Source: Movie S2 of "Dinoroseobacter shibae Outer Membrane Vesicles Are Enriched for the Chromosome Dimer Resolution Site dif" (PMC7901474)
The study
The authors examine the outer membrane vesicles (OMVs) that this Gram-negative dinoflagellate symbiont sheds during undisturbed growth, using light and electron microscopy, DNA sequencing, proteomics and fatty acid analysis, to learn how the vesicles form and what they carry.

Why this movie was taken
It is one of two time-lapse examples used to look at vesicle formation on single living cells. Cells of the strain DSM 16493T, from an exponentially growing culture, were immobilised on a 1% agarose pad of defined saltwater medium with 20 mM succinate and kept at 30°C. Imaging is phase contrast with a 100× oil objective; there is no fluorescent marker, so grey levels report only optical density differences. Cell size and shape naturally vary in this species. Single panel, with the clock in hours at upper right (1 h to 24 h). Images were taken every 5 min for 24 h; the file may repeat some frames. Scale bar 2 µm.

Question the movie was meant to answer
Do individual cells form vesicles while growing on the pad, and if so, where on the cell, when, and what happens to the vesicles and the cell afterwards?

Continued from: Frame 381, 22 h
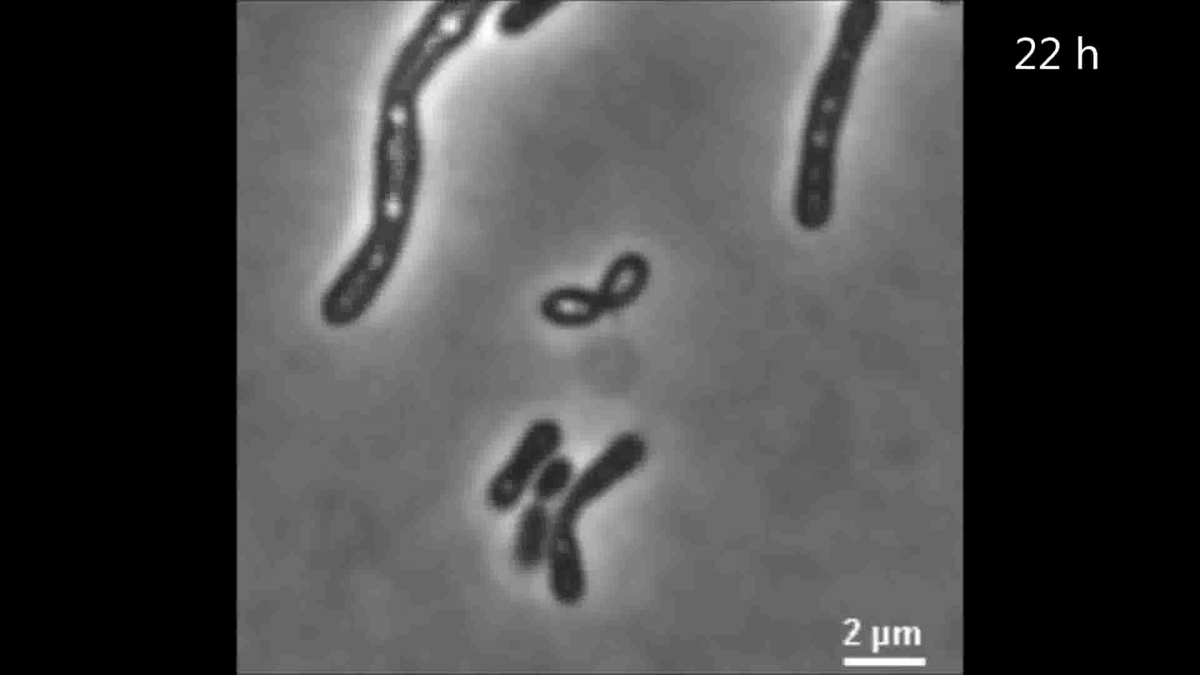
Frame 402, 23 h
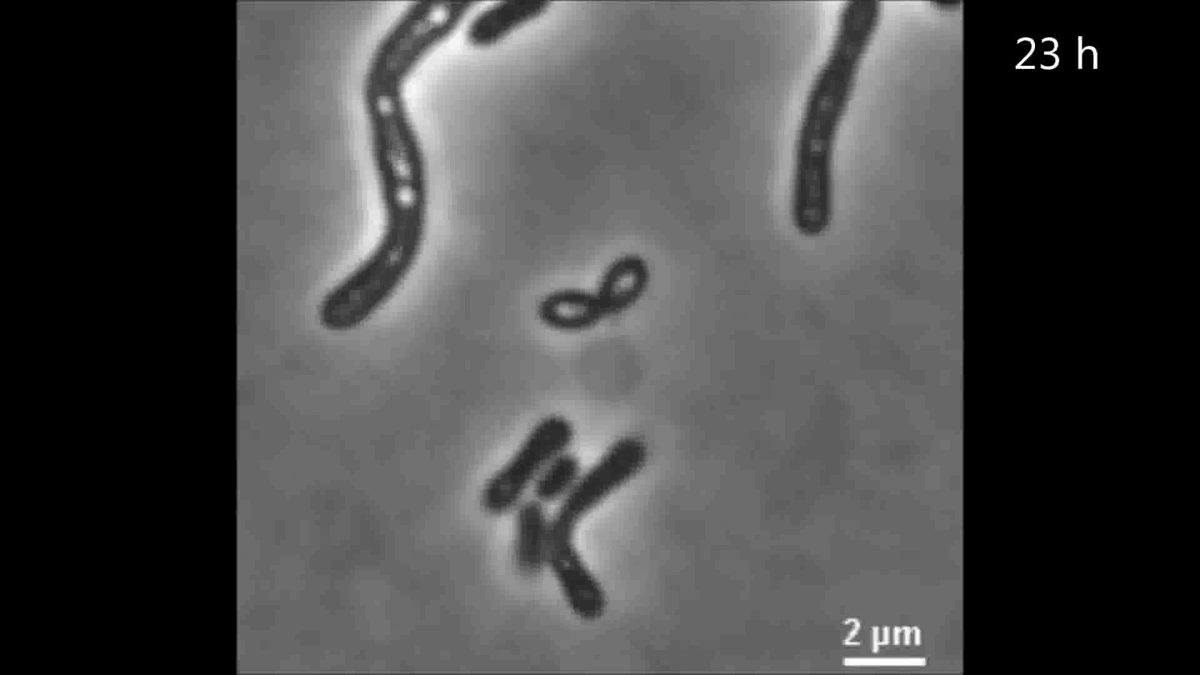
The stalled pair's bleb has now probably become a free vesicle. Early in the interval the stalk breaks visibly: a short stub stays on the septal junction and nothing resolvable crosses the rest of the gap. The vesicle nevertheless widens from about 1.6 to 1.8 µm. A last supply of lipid before the break, a thread too thin to see, unfolding of slack membrane or flattening under the pad could each account for this, so growth alone does not prove a surviving connection. The vesicle stays pale and round, while both daughters keep their length and dark outlines around pale centres, still without signs of lysis.

The long filament bends into a smoother S while its visible tip stays almost fixed, as expected when a growing rod is held by agarose friction and buckles. Its curves are not deepening constrictions, so calling the bends stalled division sites now looks less convincing.

In the lower cluster, the folded cell's far half swings outward about the narrow waist, but separation remains unproven. The leftmost cell reaches about 2.9 µm. The small ovoid lengthens only slightly, to about 1.15 µm, so it may be growing slowly, without a resolvable bleb.

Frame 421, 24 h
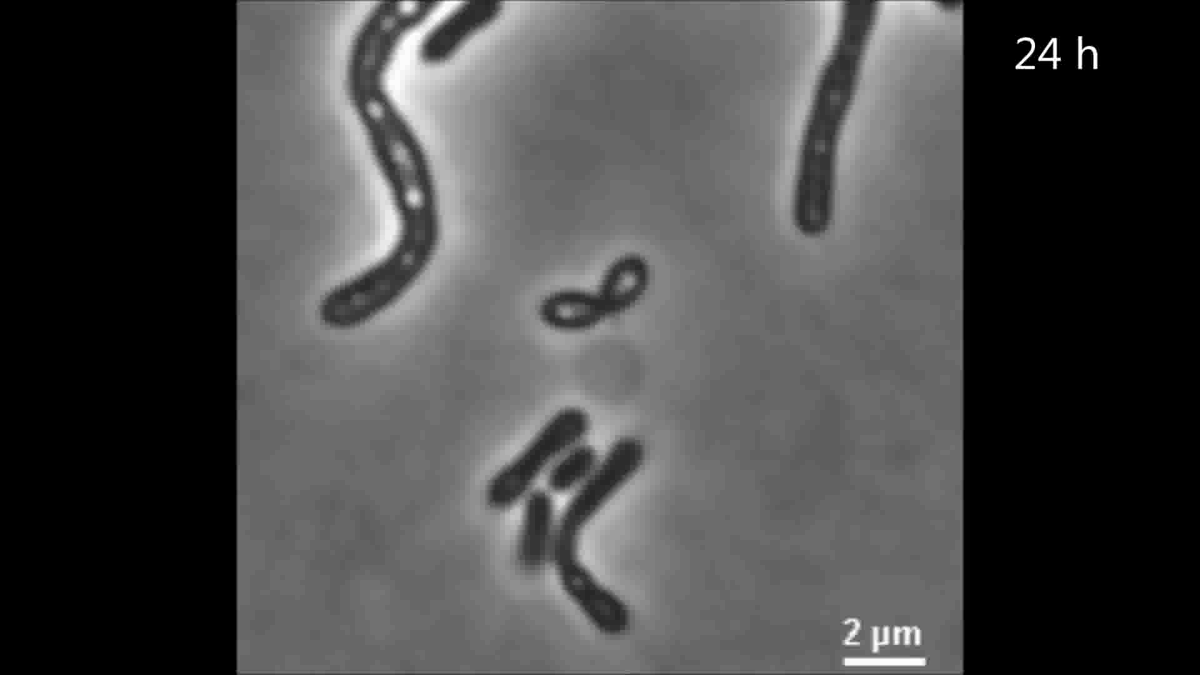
The stalled pair's vesicle is reaching a plateau: it widens only from about 1.8 to 1.9 µm, with no clear further drift or burst. With its stalk reduced to a stub on the septal junction, lipid supply has probably ended, and the levelling off fits a vesicle cut off from its parents. An unseen thread is still possible. The daughters stay dark-edged and pale-centred. They have not visibly lysed, but after hours without elongation their viability is uncertain.

The long filament keeps elongating and its S deepens, with both curves bowing outward while its tip hardly moves, supporting buckling under friction. Beside it, the pole of another cell, probably descended from its former end cell, pushes farther into view. The folded cell lengthens to about 5.4 µm and opens into a continuous curve, suggesting that its halves still share an envelope. The leftmost cell reaches roughly 3.2 µm, and the small ovoid also lengthens slightly.

By the end, one large vesicle has emerged beside one septal junction, without visible lysis. Other divisions produced none resolvable, so septation alone is insufficient; smaller OMVs remain untested here.

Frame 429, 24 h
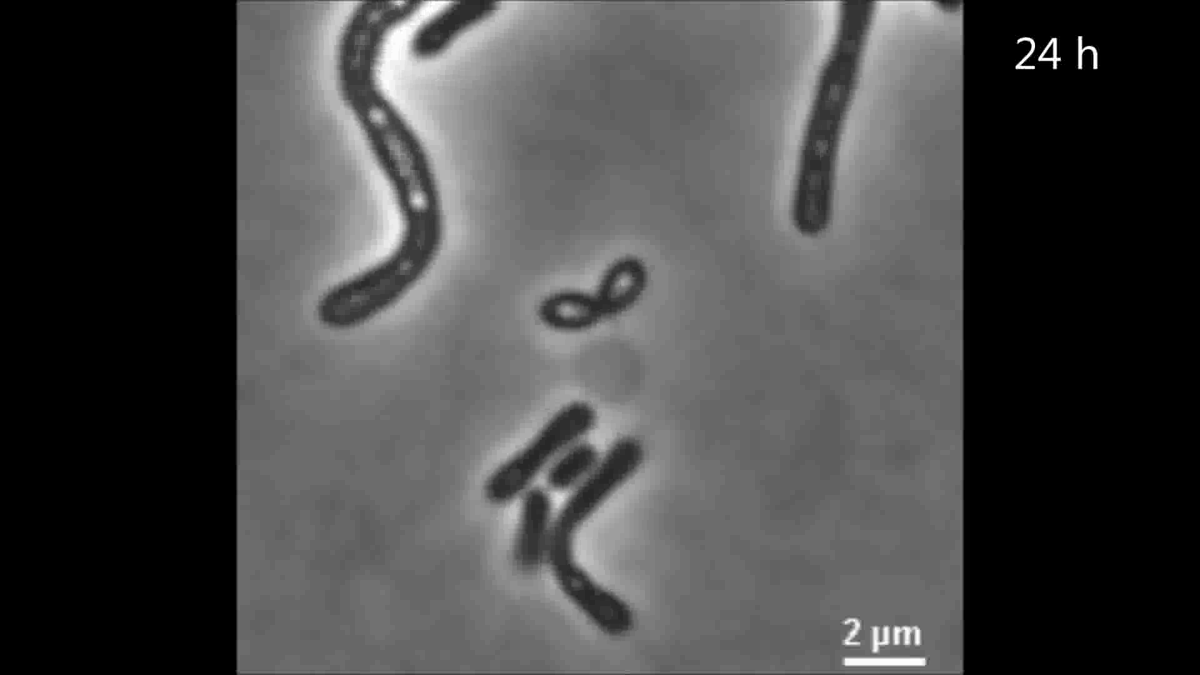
The actively growing cells are still building envelope, while the stalled pair and its vesicle have come to rest. The vesicle stays near 1.8–1.9 µm, pale, round and separated from the septal junction by the same narrow gap, with the stalk's stub still on the junction. It neither clearly swells, shrinks nor bursts, so its membrane is still retaining its contents. This steadiness fits a vesicle that has lost its lipid supply after its stalk broke, though a thread too thin to resolve cannot be excluded. Both daughters keep dark edges and pale centres without elongating.

The long filament's upper curve bows slightly farther outward while its tip stays nearly fixed, continuing the buckling. Two bright inclusions shift slightly tipward with their spacing almost unchanged, probably carried with the bending body; those higher up dim, perhaps through rearrangement or a focus change. In the lower cluster, the leftmost cell reaches about 3.3 µm, while the small ovoid, about 1.25 µm long, barely changes. Continued growth of nearby cells makes exhausted medium an unlikely cause of the pair's arrest. None forms a resolvable bleb.

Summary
*Dinoroseobacter shibae* converts succinate into cytoplasm and a layered envelope, and must draw those layers inward together to divide. Here growth and septation were loosely coupled. The lower short cell divided near-symmetrically by about 8 h, and one daughter divided again during 19 h. One of that daughter's products then split very unequally around 22 h. The large rod pinched off a small end cell around 9–10 h, then grew into a filament that buckled into an S by 24 h. The right-hand cell stalled at an early waist and elongated without dividing in view.

The initially pinched cell behaved differently. Its daughters stayed joined or touching and almost stopped growing. A faint body emerged at their junction during the clock's fifth hour, became denser from about 11 h, and enlarged from 13 h into a pale, round bleb. A narrow stalk joined it to the junction until about 22 h, then broke to a stub; the vesicle levelled off at 1.8–1.9 µm. Its low optical density suits periplasmic fluid enclosed by outer membrane, but nothing was labelled. In other work, this species' OMVs were dominated by outer membrane and periplasmic proteins and also carried DNA enriched near the replication terminus (PMC10913375).

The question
Largely answered for one pair of cells. It probably formed a large vesicle without visible lysis, at the division site: absent at 1 h, faint at 10 h, distinct at 16 h, stalked at 18–21 h, and apparently released at 22–23 h. It neither burst nor visibly shrank afterwards. An unresolved thread cannot be excluded. The daughters stayed dark-edged, but their centres lightened at about 22 h and they barely elongated, so "living" is likely early on and uncertain later. Other cells grew and divided without a resolvable vesicle. The companion Movie S1 also shows small bodies at the waists of slowed cells, and one such cell later elongated from about 3.1 to 4.6 µm, so slowed growth around vesiculation need not mean death. One large event here gives no frequency, and typical small OMVs are below its resolution.

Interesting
1. The vesicle's membrane may rival the outer membrane of both daughters: a 1.85 µm sphere has about 11 µm² of surface, against roughly 8 µm² for the pair. Arrested cells may keep making lipid while wall growth stops, delivering it through the stalk. Moderate confidence; the vesicle may be flattened. Test with membrane dye, fluorescent D-amino acids and three-dimensional imaging.

2. Constrictions can stall or relax. The rod's second constriction was clear at 10 h and shallow by 16 h. The right-hand cell's waist stopped near 0.83 µm at 8 h and a dark cross-band there faded by 12 h, but the waist did not reopen. The folded cell opened into a curve between 22 and 24 h. Division machinery may disassemble under pad stress. Moderate confidence for stalling, low for reversal, where tilt may contribute. Test with tagged FtsZ.

3. A newborn of about 1.05 µm lengthened to only about 1.25 µm in two and a half hours, so very unequal division yielded an intact cell that probably grew slowly. Moderate confidence in growth, low in DNA content. Test with DNA dye and labelled replication origins.

